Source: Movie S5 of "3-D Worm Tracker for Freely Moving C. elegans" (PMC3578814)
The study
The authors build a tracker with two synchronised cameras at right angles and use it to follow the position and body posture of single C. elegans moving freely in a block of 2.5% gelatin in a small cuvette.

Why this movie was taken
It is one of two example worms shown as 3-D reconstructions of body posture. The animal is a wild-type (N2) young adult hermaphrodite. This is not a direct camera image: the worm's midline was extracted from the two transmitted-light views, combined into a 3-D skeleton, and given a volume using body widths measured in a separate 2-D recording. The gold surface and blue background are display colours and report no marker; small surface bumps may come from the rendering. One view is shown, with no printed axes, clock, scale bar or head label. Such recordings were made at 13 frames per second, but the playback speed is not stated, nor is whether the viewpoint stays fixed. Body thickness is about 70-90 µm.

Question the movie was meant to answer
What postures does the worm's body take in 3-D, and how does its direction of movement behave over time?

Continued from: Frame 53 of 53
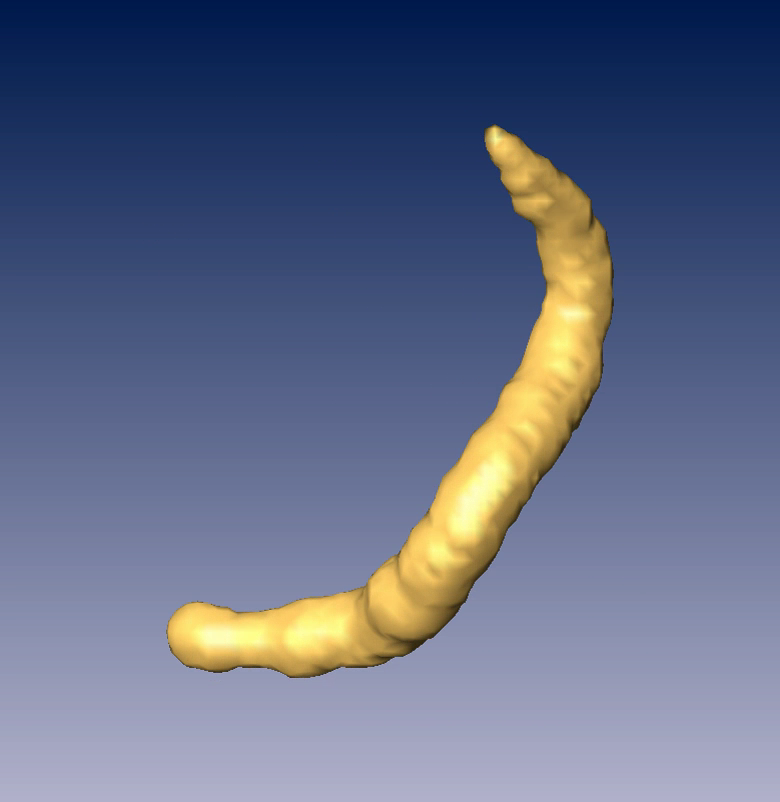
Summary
The worm moves by contracting body-wall muscle on one side while the other side relaxes. From other work, B-type motor neurons and proprioceptive coupling relay such bends rearward in forward crawling.

At the start (frames 1–12) a bend moves toward the fine tip and runs off that end. By frame 23 a new bend has formed at the opposite end, and it moves away from it through frame 27. The wave slows around frames 27–33, when the body becomes a smooth C, then goes on: by frame 41 the bends have again shifted toward the fine tip, and in frames 45–53 two bends clearly travel that way. A shaded stretch, where the body slopes in depth, moves the same way through the movie, from near the rounded end to the last fifth of the body. The rounded end is therefore probably the head and the wave forward. The fine tip looks blunt only when foreshortened or end-on (about frames 10–22).

The line joining the two tips turns by roughly 80° over the movie, so the worm may also be steering. No clock is shown. Twelve of the 53 frames exactly repeat the one before, leaving 41 postures, so the movie probably spans about 3–4 s; some jumps (11–12, 42–43) suggest skipped postures.

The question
The movie answers it in part. On posture, the worm passes from an uneven wave (frame 1) to an open C (15–34) and then to two bends of the same sense (53). It slopes strongly in depth at first: its visible length is about eight body widths in frames 2–12, against about eleven around frames 23–36 and about thirteen in the companion one-minute movie (S6). In frames 14–21 the fine-tipped end points almost at the viewer while the trunk stays curved. A flat worm so placed would look straight, so the posture is very likely non-planar, unless that tip is misreconstructed.

On direction, bends and depth slope travel toward the fine tip, with a near-standstill around frames 27–29 and no reversal. Net travel cannot be seen, because each image is re-centred on the worm, so actual direction of movement is inferred from the wave.

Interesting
First, the worm may be making a gradual turn. Its body axis rotates while most bends curve to the same side (frames 7–53), which could reflect biased muscle drive steering it without a reversal. Wild-type worms also curve more during forward runs in gelatin cubes than in thin films (PMC4424945). Confidence is low to moderate, because a change of tilt in depth also rotates the projected axis. Plotting head heading and mean curvature in fixed 3-D coordinates would test this.

Second, two successive bends turn the same way (frames 45–53), unlike the alternating bends of the one-minute movie. The opposing half-wave may lie in depth. Because the body behind the head is thought to bend only dorsoventrally (PMC4424945), this would need twist along the body, or unequal drive to the four muscle quadrants. Confidence is moderate for the pattern and low for the cause. Measuring torsion along the 3-D midline, then imaging muscle calcium by quadrant, would test it.

Third, the head end makes small bends that do not travel (frames 27–41). These may be exploratory movements partly independent of the body wave, since the head can bend in all directions (PMC4424945). Confidence is low, because tip reconstruction is faulty. Checking both raw camera views, then silencing head motor neurons such as SMD or RMD, would test it.

